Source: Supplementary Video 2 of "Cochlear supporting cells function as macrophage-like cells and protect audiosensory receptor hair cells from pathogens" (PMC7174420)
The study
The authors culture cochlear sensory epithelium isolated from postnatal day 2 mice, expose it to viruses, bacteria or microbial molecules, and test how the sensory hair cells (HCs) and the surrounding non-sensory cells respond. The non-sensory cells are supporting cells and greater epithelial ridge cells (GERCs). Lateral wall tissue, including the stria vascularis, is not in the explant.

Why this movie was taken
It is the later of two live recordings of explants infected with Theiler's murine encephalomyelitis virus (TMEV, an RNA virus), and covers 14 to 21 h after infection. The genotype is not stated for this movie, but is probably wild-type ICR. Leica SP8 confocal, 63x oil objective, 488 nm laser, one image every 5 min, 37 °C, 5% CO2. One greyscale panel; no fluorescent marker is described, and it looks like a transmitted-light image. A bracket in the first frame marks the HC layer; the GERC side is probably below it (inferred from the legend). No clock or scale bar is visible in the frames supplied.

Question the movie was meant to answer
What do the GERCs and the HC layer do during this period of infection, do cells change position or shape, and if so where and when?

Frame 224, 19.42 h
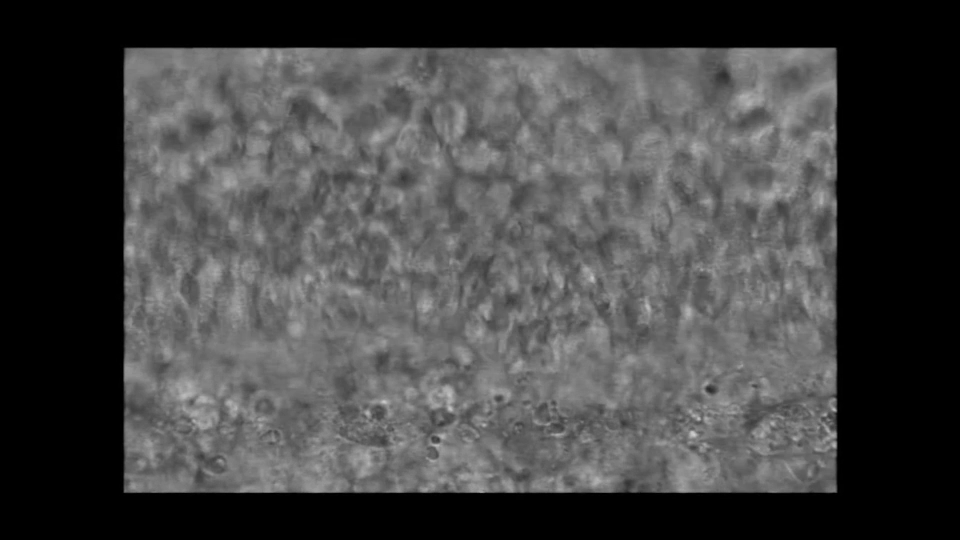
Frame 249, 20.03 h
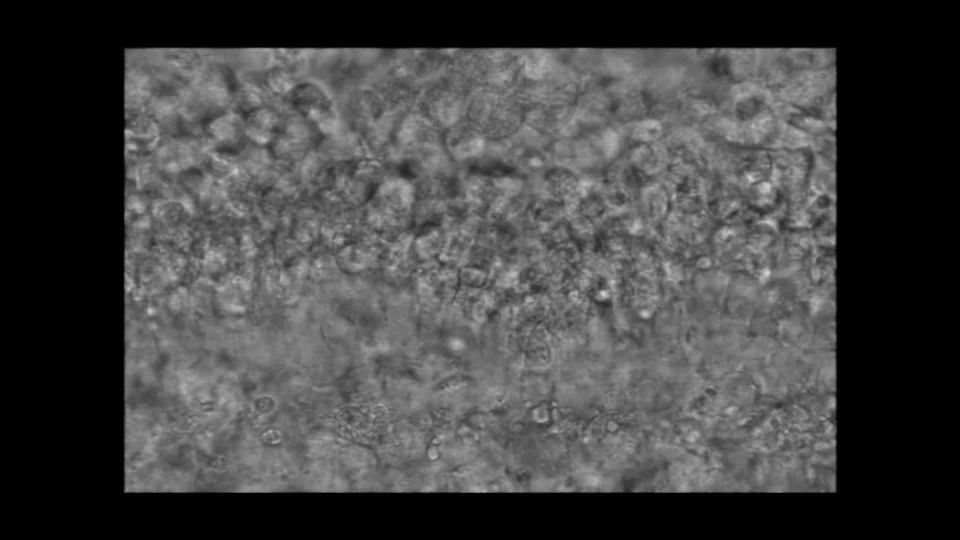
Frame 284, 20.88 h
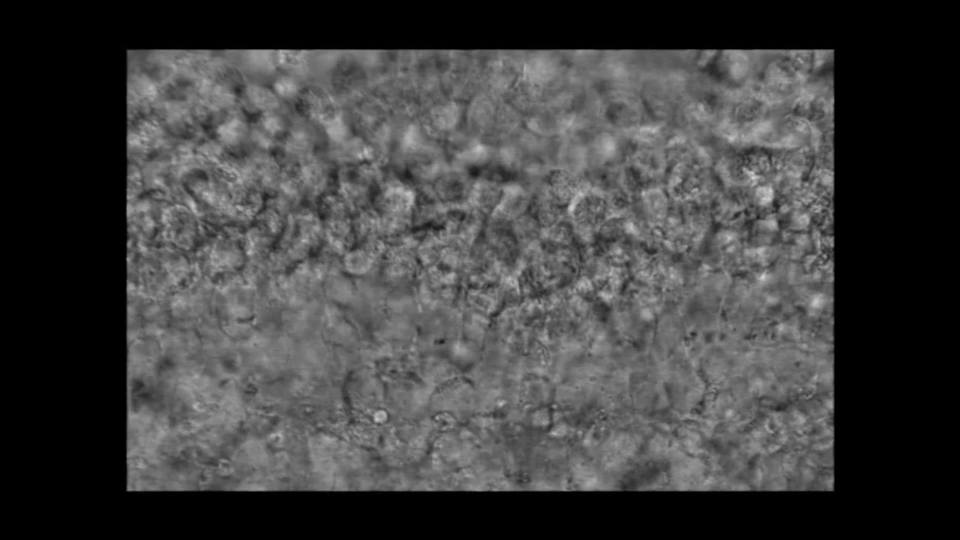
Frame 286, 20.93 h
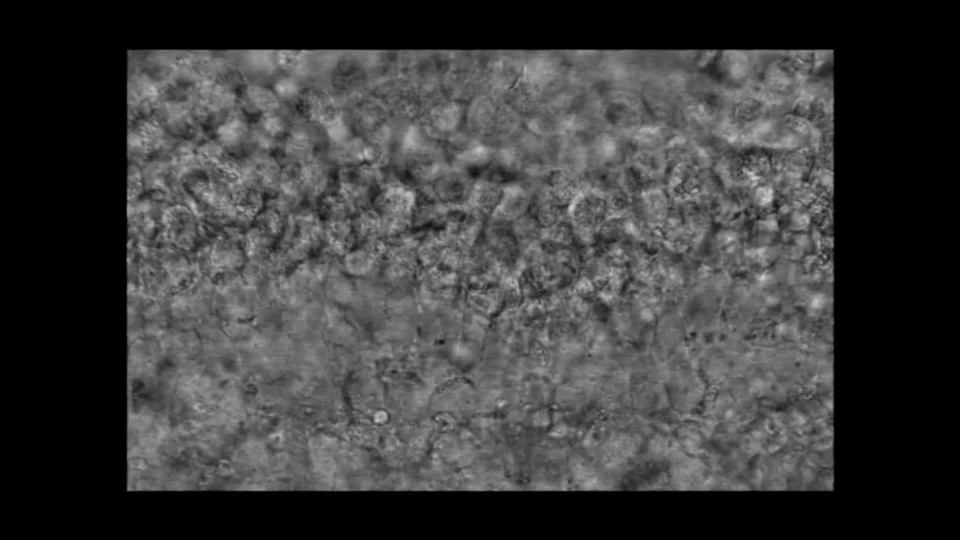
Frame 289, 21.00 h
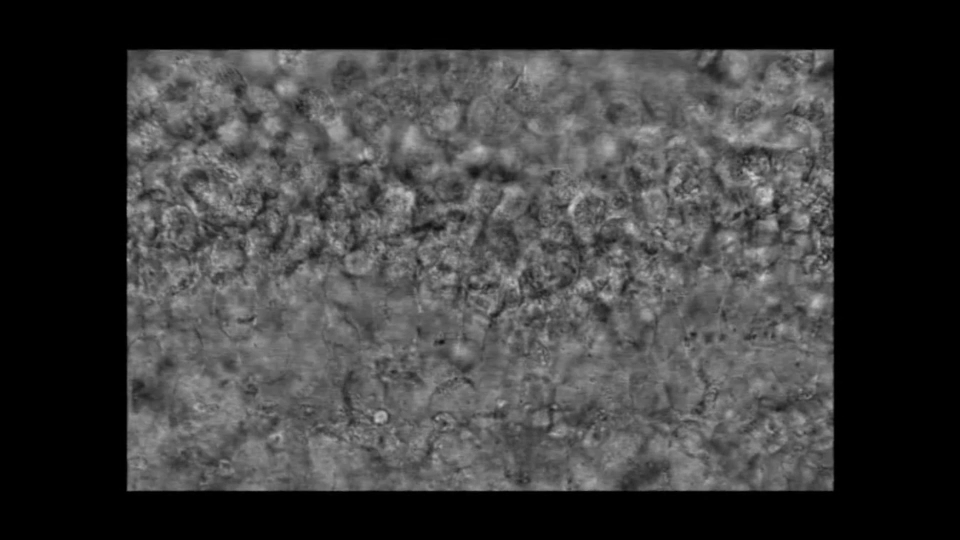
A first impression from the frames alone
The smooth strip behind the moving band may be vacated basement membrane or a thinned layer, not an intact GERC sheet. Seen: as the crowded tissue shifts outward, a smooth, low-texture strip widens behind it, and after about 20.2 h it carries only fine lines and sparse bodies. The notes read this as a continuous GERC sheet. Inference: the columnar GERCs may have left or lifted as a sheet, exposing basement membrane or the tympanic-side layer. The fixed far-side bodies would then lie on the substrate and would not show that GERCs stayed put. This would bring the movie closer to GERC migration or sheet detachment, and would weaken the shear reading. Thin, flattened GERCs or a basal focal plane are alternatives.

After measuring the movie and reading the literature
Infected ridge cells may leave bare ground behind
In one virus-infected mouse cochlea explant, a smooth strip opens behind ridge tissue sliding outward over the hair cells; it is probably ground that many cells have left, as the authors' own 24-hour electron micrograph labels "no cells", but this movie alone cannot rule out a change of focus.

What cannot be settled comes first. This is a single transmitted-light view of one explant, with no z-stack, nuclear stain or matrix marker, so whether cells still lie above the smooth strip cannot be tested here. One measurement also came out against a simple reading that the strip opens by cells sliding away: the edge of the crowded band retreats a median of 22 px between 19.08 and 19.49 h, in 17 of 22 columns, while tissue at that edge moves only 7-8.5 px. The remainder is texture fading locally.

What is seen is still definite. The tissue slides outward over the hair cell region while the row of small bodies stays put: in that interval 16 of 16 tiles at y 320 move outward and 0 of 32 in the bodies rows do. The fading is concentrated in the strip: followed tiles fall to 0.73-0.81 of their texture there, against 1.05 in the bodies rows and 0.94-1.10 in the mid-band. A uniform focus change is therefore unlikely, though local sagging or tilt is possible, and sharpness does vary through the movie. The widening claimed after 20 h is not supported; tissue is almost still then, and a contrast-independent width shrinks. Faint lines do appear, without radial order.

The interpretation rests mainly on the paper's fixed tissue. The abstract reports elimination of infected cells by detachment. Electron micrographs show heaped round ridge cells at 19 h, processes and fibres at the far edge at 21 h, and at 24 h a fibrous ridge labelled "GER (no cells)" beside "GERCs on HC layer". I infer that the movie's strip is the start of that zone, with cells leaving outward and probably upward, probability about 0.6. Complete baring is not shown: many cells remain at 21 h, and nuclei lie in the bracketed ridge at 24 h in a whole mount. Exposed basement membrane and lifting as one sheet are both undemonstrated; the graded slide and separate round cells speak against the latter.

The only other movie, 9-14 h, precedes this event and lacks the strip; there is no uninfected control movie. The first reader's caution is useful: stationary far-side bodies do not prove that ridge cells stayed. As biology, the vacated ridge is already in the source paper. New here is only the timing and graded slide in one explant.

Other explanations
1. Focus or tissue height change revealing a smoother deeper plane under GERCs still present: about 0.27 as the main cause, and likely a contributor. For: most of the edge retreat is texture loss, not movement; bodies sharpen before the opening (4.29 at 18.40 h to 8.05 at 19.08 h); whole-field sharpness varies. Against: it cannot produce the graded slide, and during the opening the bodies and mid-band keep their texture while the strip loses it, so a uniform focus shift is unlikely; a tilted or locally sagging tissue remains possible.
2. Thin, flattened GERCs covering the strip: about 0.1. For: fine lines could be cell borders; nothing shows the strip is cell-free. Against: SEMs show round cells and fibres, no flat sheet.
3. Intact full-height GERC sheet in the strip: about 0.03. Against: rounded, detached GERCs at 19-24 h in SEM; inferred for this explant, not measured.
4. Display or threshold artefact: accounts for the apparent widening after 20 h, not for the opening at 19.1-19.5 h.

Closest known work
PMC7174420 (source, opened): nearest. Same virus, tissue and period; reports GERC detachment and shows a GER with no cells at 24 h. Left as new: only the time of opening and the graded slide in one live explant.
PMC8629241 (same group, opened at passages): infected GERCs had migrated onto the HC layer at 20 h, most SCs had died by apoptosis; migration credited to the source. The passages read do not describe the vacated strip.
PMC11852777 (opened at passages): measles-infected airway cells detach en masse with loss of junction proteins; other tissue and virus.
PMC8608324 (search listing only, not opened): GER cells migrate into the organ of Corti after supporting cell ablation; no virus.

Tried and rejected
Half-maximum strip width (84 to 116 px after 20 h): follows band contrast, not movement. Sliding alone as the cause of the opening: fails, 7-8.5 px of tissue movement against about 22 px of edge retreat. A uniform focus shift as the cause of the texture loss: disfavoured, bodies 1.05 and mid-band 0.94-1.10 against 0.73-0.81 in the strip. Line orientation as a test for radial fibres: no radial preference, uninformative because of scan texture. Pattern persistence to date exposure: strip, bodies and band all decorrelate. Field rescaling as the cause of movement: too small. Literature searches for a denuded ridge in infected or drug-treated explants: nothing closer than the source.

